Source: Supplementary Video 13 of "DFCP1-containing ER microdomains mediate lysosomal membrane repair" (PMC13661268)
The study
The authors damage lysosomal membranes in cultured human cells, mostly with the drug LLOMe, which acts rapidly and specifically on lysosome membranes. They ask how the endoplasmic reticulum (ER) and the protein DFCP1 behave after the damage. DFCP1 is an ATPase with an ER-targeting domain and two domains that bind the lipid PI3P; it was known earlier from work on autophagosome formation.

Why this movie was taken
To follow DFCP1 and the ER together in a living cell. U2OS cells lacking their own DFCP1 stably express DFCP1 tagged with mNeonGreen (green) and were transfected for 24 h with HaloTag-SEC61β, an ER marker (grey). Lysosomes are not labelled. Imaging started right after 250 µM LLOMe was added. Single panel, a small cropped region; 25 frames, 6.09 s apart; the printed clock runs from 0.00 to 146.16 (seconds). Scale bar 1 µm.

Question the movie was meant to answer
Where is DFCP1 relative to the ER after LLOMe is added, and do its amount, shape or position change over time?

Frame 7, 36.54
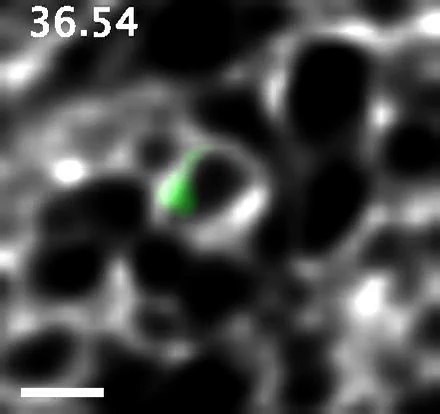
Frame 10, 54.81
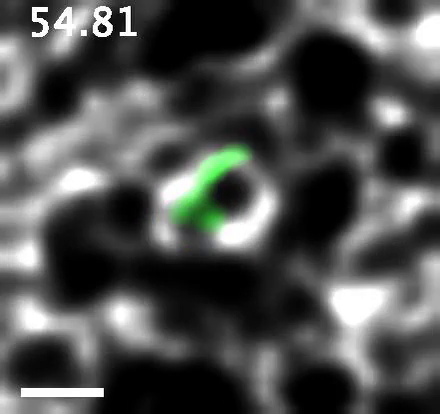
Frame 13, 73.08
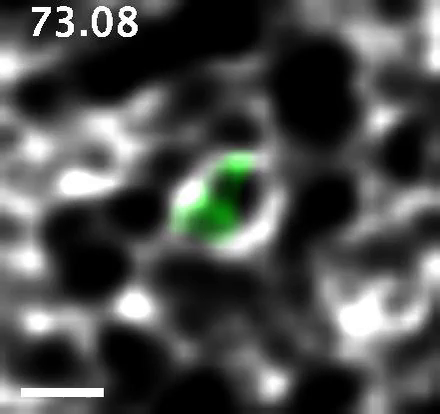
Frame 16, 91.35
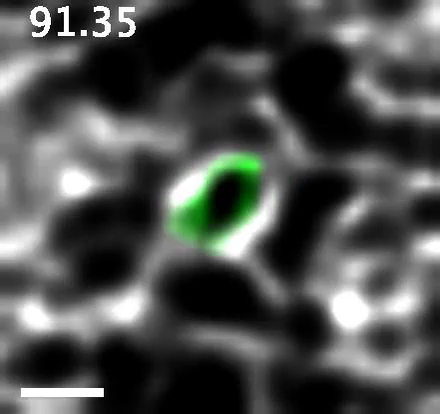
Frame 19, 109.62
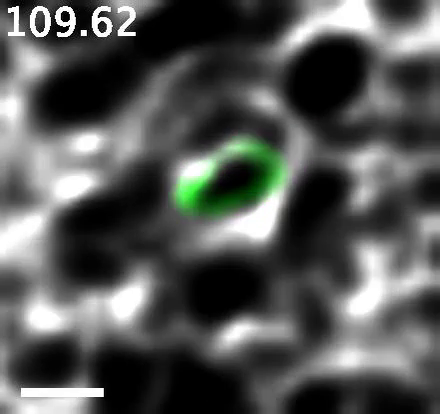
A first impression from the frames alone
The bar forks at one end and a second arm appears against the ER cup before the ring clears. Seen: at 54–61 s a faint foot splays from the lower end, giving an inverted-Y outline. At 67–73 s the area between the arms fills dimly. At 79 s a bright segment lies along the inner face of the ER cup, on the side that was bare at 73 s, and a dim rim already links it to the cap. The dark interior then widens to 91 s. Inference: this could be a flattened DFCP1-bearing cisterna or disc opening from one end, a second DFCP1 patch seeded at another ER contact and fusing with the first, or a coated cap passing through focus. A separate seed at the opposite contact would be a distinct mechanism from spreading around the rim.

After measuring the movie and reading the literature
DFCP1 bar opens from one end into ring
In one filmed event, a green DFCP1 bar beside a round gap in the ER splays at its lower end and the splayed arm reaches the opposite ER wall to form a ring, staying joined to the bar in the imaged plane; whether the patch turned, spread or opened cannot be settled without depth information.

What is missing comes first. This is one event in one plane, without a lysosome label. Tilt, focus, spreading and a seed out of plane cannot be told apart with certainty, and no figure of the paper could be viewed.

After lysosome damage DFCP1 gathers on nearby ER. Here a green bar lies beside a bright ER pad at a round hole in the ER, with an ER cup opposite. The reported fork, second arm and clearing are in the pixels. A foot is faint in frame 8 and a separate peak in frames 10-11. Green then fills the gap, a bright segment lies at the cup in frame 14, and a ring holds from frames 16 to 18 in the test I made.

The arm is not new at 79 s. The green edge had already reached 0.60 µm from the pad in frames 10-11, slipped back in frame 12, and met the cup in frame 14. The cup face had been bare, with room below saturation at the tested point. DFCP1 is one connected object in 11 of 11 frames at low thresholds, though it splits in some frames at higher ones. This argues against a separate seed in the plane, without excluding one above or below.

What makes the ring? Visible DFCP1 stayed flat in frames 11-13 while the shape widened. In Video 12, one object in one of four other movies, a bar becomes a filled patch, returns to a bar, forms a ring and ends as a bar. That is most simply a patch turning. I therefore prefer one patch revealed by tilt or focus, with some spreading, at about 0.65 in all.

Several measurements go against a purely geometric reading. The near limb stays in place while the far limb travels. Visible signal rises about fivefold before the fork. ER darkening in the hole looked like a focus change, but its link to ring width disappears once time is removed; it is local to this hole, yet its cause is open. Video 12 also shows small patches merging and separating, and separate patches appear in three of four other movies.

The paper reports rapid rearrangement, fusion and fission, partial encirclement, and puncta extending into rings or cups. Starvation omegasomes go from spot to ring, and several DFCP1 sites coalescing on one mitochondrion are published. What remains is the order of shapes in a single event, of modest interest. Fast z-stacks with a lysosome marker would decide.

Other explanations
1. Separate seed at the ER cup, then fusion: about 0.15. For: sharp brightening at the cup in f14 (0 to 117 in two frames); separate patches seen in 3 of 4 other movies, with apparent merging and separation in Video 12; links between arm and bar weaken at higher thresholds in f11 and f15. Against: 0 of 11 frames show a disconnected patch at thresholds 10-30, and a foot grows from the bar first. A seed outside the plane is not excluded.
2. Flattened cisterna or disc opening from one end: about 0.13. For: fixed near limb, far limb moving. Against: two limbs of one cisterna are not resolved, and Video 12's patch returns to a bar.
3. Spreading of one patch around the rim: about 0.25 (inside the best explanation). For: strong rise before the fork. Against: flat visible amount in f11-f13, itself a lower bound because of clipping.
4. Processing artefact: about 0.05. Against: zero background, persistence, headroom at the tested point. Deconvolution may still sharpen the fork and empty the hole.
Remainder: other or mixed.

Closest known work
Nearest: PMC13661268 (source, opened): same protein and damage; puncta extend to rings or cups, with fusion and fission. Left as new: only the order of shapes in one event (one-end foot, dim fill, far limb at the ER cup).
PMC10329651 (opened): starvation omegasomes in mNG-DFCP1 U2OS cells grow from a spot to a ring; expansion and maturation about 100 s each. Different trigger; no fork in the parts read.
PMC6739445 (opened): several DFCP1 omegasomes form on one mitochondrial fragment and coalesce. Precedent for multiple seeds; different organelle.
PMC9562894 (opened): phagophore precursors open into flatter cisterns next to the ER. Precedent for an opening cisterna; a different membrane, about 200 nm.
PMC12081312 (opened by search terms): VPS13C at ER-lysosome contacts after damage; no DFCP1 passage returned.

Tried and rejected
ER darkening of the hole as evidence for a focus change: dropped as specific support, since the correlation with ring width is lost after removing time (-0.17) and in frame-to-frame changes (-0.09). Other dark ER holes as control: they did not darken, so the change is local but its cause is open. A first single-hole control was uninformative (0 in all frames). Angular kymograph: blurred by movement of the centre. Saturation as the reason the cup looked bare: rejected at the point tested. Disconnected seed: 0 of 11 frames at thresholds 10-30, but splits appear at 40 and above. Video 4 too coarse; Video 11 judged by eye only.

